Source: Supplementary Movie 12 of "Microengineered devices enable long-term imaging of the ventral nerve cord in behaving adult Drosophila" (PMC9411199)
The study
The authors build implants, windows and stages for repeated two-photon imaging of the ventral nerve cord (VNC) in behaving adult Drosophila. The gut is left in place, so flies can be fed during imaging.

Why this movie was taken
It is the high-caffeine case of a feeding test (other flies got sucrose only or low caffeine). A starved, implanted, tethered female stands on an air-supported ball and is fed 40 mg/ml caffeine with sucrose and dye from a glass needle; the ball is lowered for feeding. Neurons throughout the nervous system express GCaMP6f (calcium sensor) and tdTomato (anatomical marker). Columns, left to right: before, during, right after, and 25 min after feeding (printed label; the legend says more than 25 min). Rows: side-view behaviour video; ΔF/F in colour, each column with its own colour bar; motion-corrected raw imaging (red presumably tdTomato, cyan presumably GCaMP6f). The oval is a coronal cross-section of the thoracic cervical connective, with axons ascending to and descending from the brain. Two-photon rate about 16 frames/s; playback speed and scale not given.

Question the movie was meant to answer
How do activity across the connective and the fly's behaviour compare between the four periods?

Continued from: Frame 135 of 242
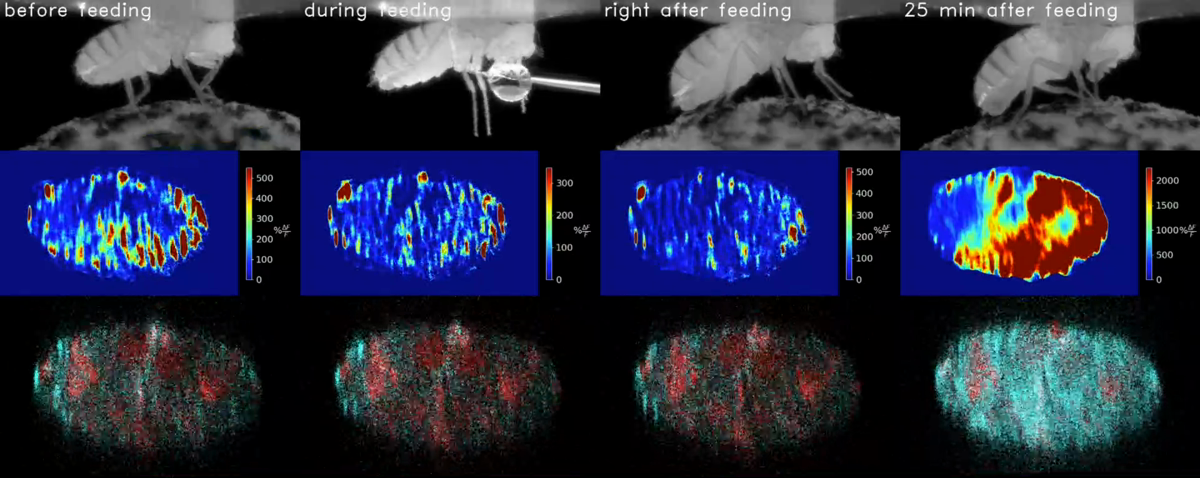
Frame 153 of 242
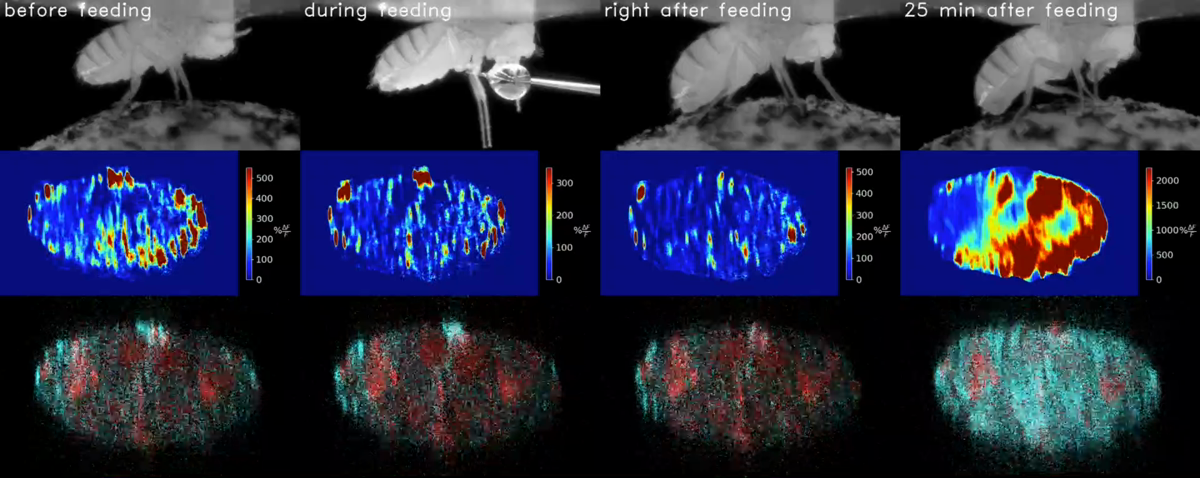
Before feeding, the walking fly now recruits the midline-edge axons strongly: one active spot broadens into a cluster above about 500% ΔF/F, and raw GCaMP there jumps within a few frames, around a brief falter in her stepping. The flank axons, already high from the start of walking, change little until stepping ends. The two groups are therefore not driven by one common walking signal.

During feeding, the same midline-edge axons also enlarge and brighten while her unsupported legs mostly hang and extend downward. Because this cluster rises in both walking and suspended states, a feeding-specific role is unlikely. It may carry arousal or a body signal that the leg view misses, such as abdominal, neck or proboscis movement.

Right after feeding, stance and axonal activity barely change. At 25 minutes, the load begins to recede while her legs stay still: raw GCaMP falls by about 8% across the section, the inner pocket loses more, and the area above about 2,000% ΔF/F shrinks by about a sixth. The giant-fibre-like profiles hold their calcium, so clearance is uneven.

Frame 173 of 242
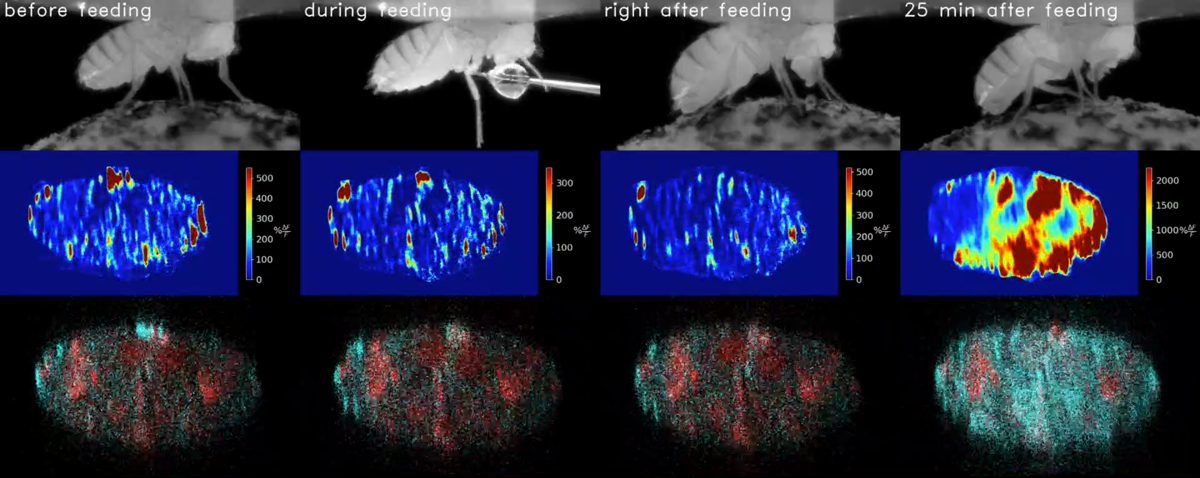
Before feeding, the fly stops walking and the walking-related axons clear their calcium. She reaches out with her forelegs, lowers and plants them, and then stands with the ball nearly still. Activity in the lower flank and along the far (probably ventral) edge shrinks progressively from broad patches to isolated spots, and an upper-flank spot also fades. The decline starts while the forelegs are still extended, so the walking drive probably falls before the legs settle, and reaching alone does not maintain it. A smooth decline fits reduced firing plus calcium clearance and slow GCaMP6f decay. The midline-edge cluster stays above about 500% ΔF/F, so it outlasts stepping and more likely reflects arousal or an unseen body signal.

During feeding, a foreleg lifts toward the droplet while the midline-edge cluster shrinks somewhat. Right after feeding, activity wanes slightly in an almost unchanged stance.

At 25 minutes, calcium keeps receding in many axons while her legs stay still: the continuous territory starts to break up along its margins and raw GCaMP falls by about a tenth, while the giant-fibre-like profiles stay near 2,000%. Over the same interval the walking-related flank signal falls by about half, so the late load clears far more slowly, which points to ongoing firing or impaired clearance.

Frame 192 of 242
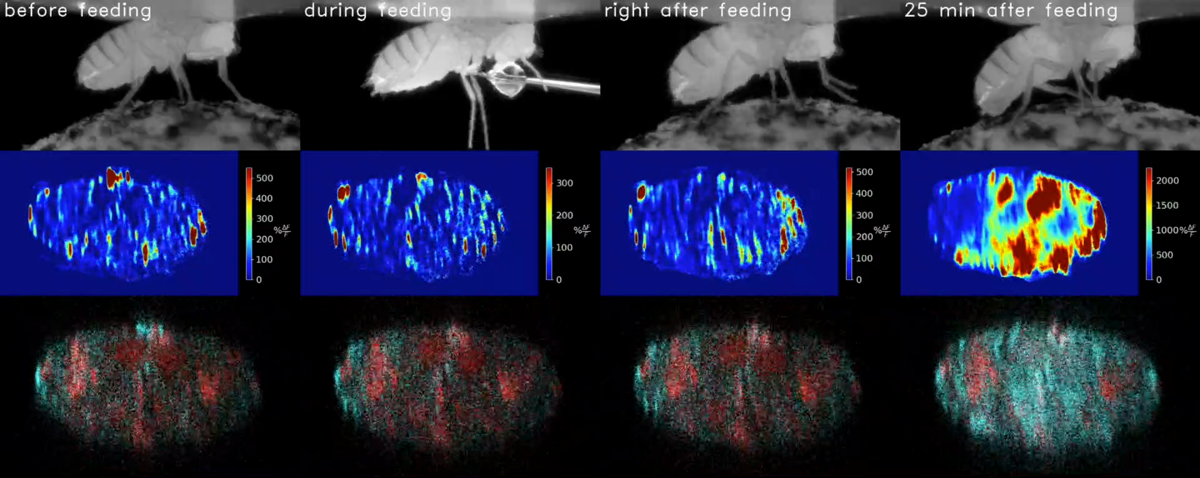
Twenty-five minutes after feeding, the retreat from the calcium crest becomes plain across the connective. Axons along the far (probably ventral) edge slip below about 2,000% ΔF/F, breaking the continuous territory into patches, the area above that level falls by almost a third, and the less responsive inner pocket widens. The two giant-fibre-like profiles keep their calcium and so begin to stand out as a pair. Raw GCaMP falls by about a tenth but stays bright, and the fly barely moves. At least some axons can therefore still extrude or sequester calcium, which weakens a complete failure of clearance.

Right after feeding, the flank axons first quieten in the standing fly, then brighten as she shifts her legs, folds a foreleg and extends it off the ball. Several pass about 500%, with lower midline axons rising too. This repeated coupling supports a leg-command or feedback role.

During feeding, the midline-edge axons fade while the legs hang and swing. Before feeding, that cluster shrinks slightly in the standing fly.

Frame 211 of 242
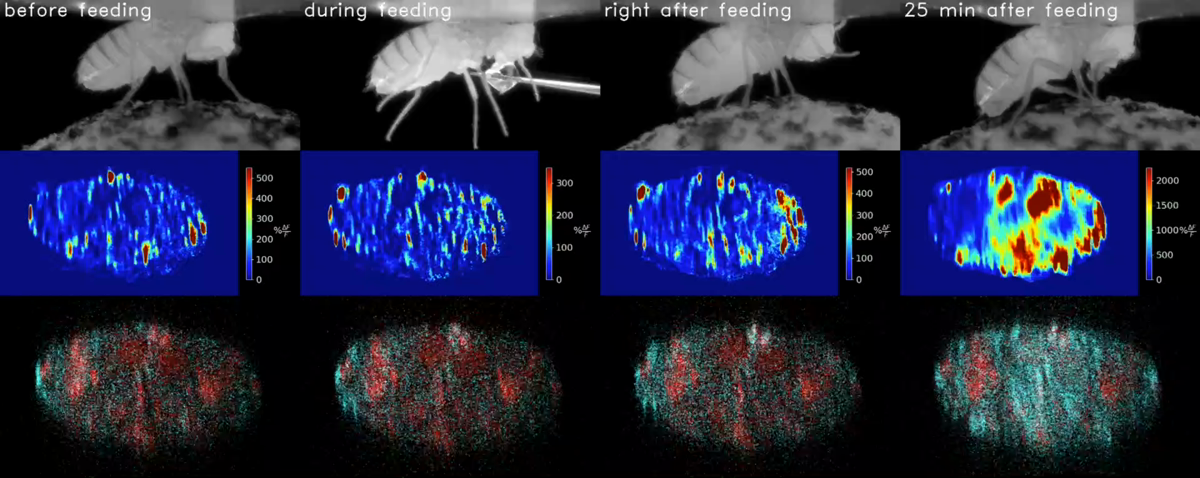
Right after feeding, the fly returns to active leg movement and the connective recruits a second axon group. She lifts and extends her forelegs, then plants one as the ball turns beneath her, so she has probably stepped, and finally raises a foreleg again. The flank axons, already above about 500% ΔF/F, enlarge slightly through the step and then ease a little. The midline-edge axons climb later, from roughly 250% toward 500%, and stay up as the flank eases. This repeats the order seen in walking before feeding and fits a slower arousal or body signal building behind a leg-related drive.

Before feeding, the midline-edge cluster shrinks to one main spot in the standing fly, so it does decay after walking, only later than the flank. During feeding, it brightens again late, as the hanging legs spread and a foreleg reaches the droplet.

At 25 minutes, the ventral axons lose a little more calcium without movement: clearance continues, but slowly and incompletely.

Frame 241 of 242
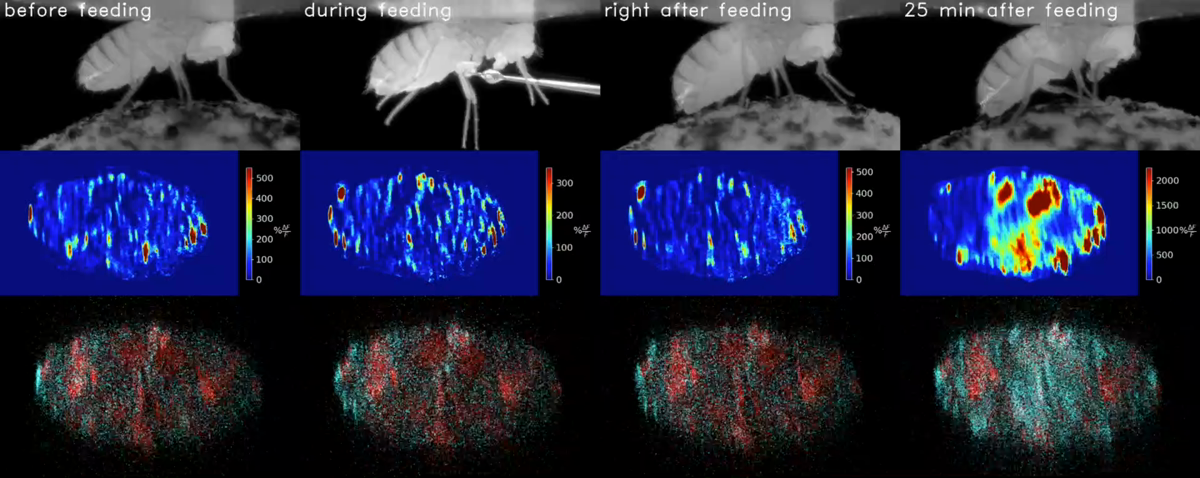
Right after feeding, the fly's bout of leg movement ends and the flank axons switch off. Their decline begins while a foreleg is still held off the ball, then continues after she lowers it and stands, leaving small active spots; the midline-edge axons fade too. As when she stopped walking before feeding, falling drive probably precedes settling, with calcium clearance and GCaMP6f decay smoothing the fall.

During feeding, the droplet shrinks to a small bead, consistent with her drinking. Several lateral axons strengthen although her legs now hang nearly still, weakening their proposed leg role. Before feeding, the midline-edge cluster fades almost to background as she stands.

At 25 minutes, most axons keep losing calcium and the spared pocket widens, but the two giant-fibre-like profiles beside the midline hardly decline, and they stay near or above about 2,000% ΔF/F along with patches on the flank and ventral edge. Her abdomen draws slightly inward again while her legs stay planted. Clearance therefore varies among axons. The late state remains broader and slower than walking activity, fitting a caffeine effect, though firing and calcium-store release remain unseparated.

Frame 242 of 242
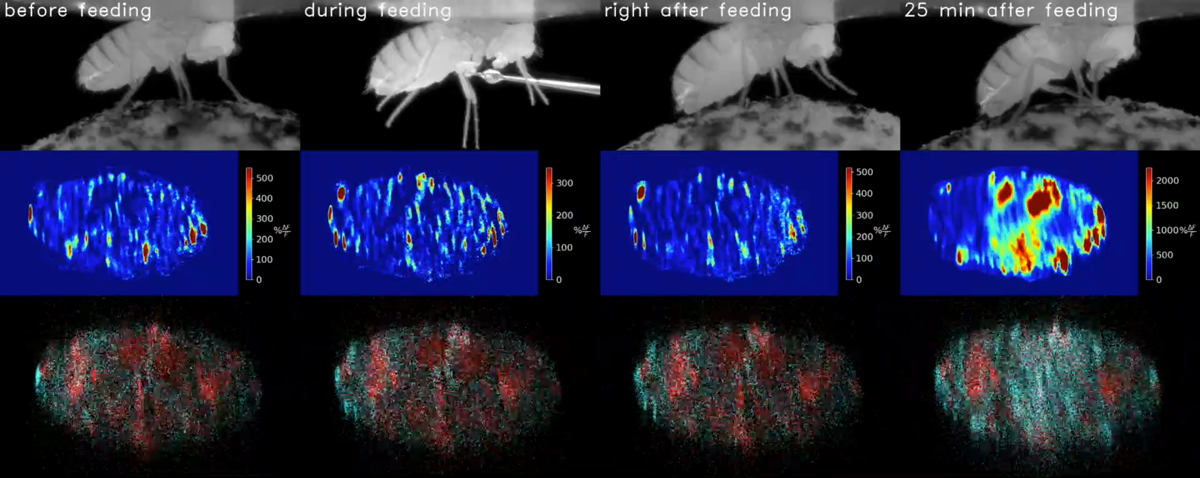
Neither the connective nor the fly changes visibly over this single-frame step. The same axons stay active in all four periods and no leg moves; the grainy differences in raw GCaMP are frame-to-frame noise. Calcium in these axons evidently changes too slowly to shift between adjacent frames.

The closing state still separates the periods. Before and right after feeding, the standing fly keeps only small groups of axons active, mostly near the flanks and lower edge, so standing has its own sparse traffic once the walking-related drive has gone. At 25 minutes, she is equally still, yet large axon groups remain above about 2,000% ΔF/F, most clearly the paired giant-fibre-like profiles beside the midline. The late load is therefore uneven, held longest by particular axons, and only partly cleared when the movie ends. Caffeine is a plausible cause, but this fly alone cannot exclude effects of sugar, satiety or time; that requires the sucrose-only and low-caffeine flies.

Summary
Descending axons in the cervical connective carry commands from the brain to the nerve cord, and ascending axons return body state; GCaMP6f reports calcium entering them. Before feeding, the standing fly keeps sparse axon groups active. She walks from about frame 104 to 153, when flank axons rise past 500% ΔF/F and midline-edge axons follow, then decay later. Right after feeding, leg-movement bouts (about frames 54-106, on and off, and 182-212) recruit similar flank axons. During feeding, the suspended legs kick with loose coupling to axonal activity, and the droplet later shrinks.

At 25 minutes, a calcium wave crosses the connective. The dorsal midline edge is bright from the start, dorsolateral axons on both sides load next (raw GCaMP half-risen by about frames 35-52), and ventral and giant-fibre-like axons load last (about frame 80). The section peaks near frame 122 and then clears unevenly, losing least in the giant-fibre-like pair. The one-sided look of the ΔF/F map largely reflects a higher baseline on the other side. Her legs stay planted, but her abdomen draws in by about 2% of body length as the rise steepens, then slowly extends and retracts.

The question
The movie clearly separates the periods for this fly. Before and right after feeding, activity is sparse and rises with leg movement. During feeding it stays patchy, on a narrower colour scale, despite kicking legs. At 25 minutes, a connective-wide wave accompanies a gathered stance without stepping. The companion movies strengthen a link to high caffeine: at 25 minutes, the sucrose-only and low-caffeine flies still move their legs and show patchy activity without such a wave, and comparable waves occur in all three high-caffeine flies shown, twice in two of them. With so few animals and one dose comparison, direct caffeine action and failing health at a high dose remain unseparated.

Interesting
First, the giant-fibre-like axons load late and clear late (dark at frame 46, filled by about 110, paired hot spots at 242). Similar late-filling pairs appear in other waves of the companion movie. Large axons may need stronger drive, or clear calcium slowly because of their low surface-to-volume ratio. I am confident of the timing, less so of their identity. Giant-fibre-specific GCaMP with electrophysiology would test this.

Second, massive axonal calcium occurs without stepping. Seizure-like firing could lock posture by co-contracting muscles, caffeine could release stored calcium through ryanodine receptors without spikes, or a spreading loss of ion balance could silence motor output. In other work, flies with a poisoned sodium-potassium pump alternate activity with motionless comas and transiently lose potassium balance in the brain (PMC3236231). The slow abdominal movement shows that motor output is not wholly absent. Voltage imaging, extracellular potassium recording, leg electromyography and ryanodine-receptor knockdown would separate these.

Third, the midline-edge axons rise after the flank axons during walking and outlast them, and also vary in the suspended fly. They may carry arousal or unseen abdominal, neck or proboscis signals. In other work, many ascending neurons report behavioural states such as walking or proboscis extension rather than single-leg movements (PMC10076225). I am moderately sure of the order, seen in two bouts. Filming these body parts and imaging identified ascending and descending neurons would test it.

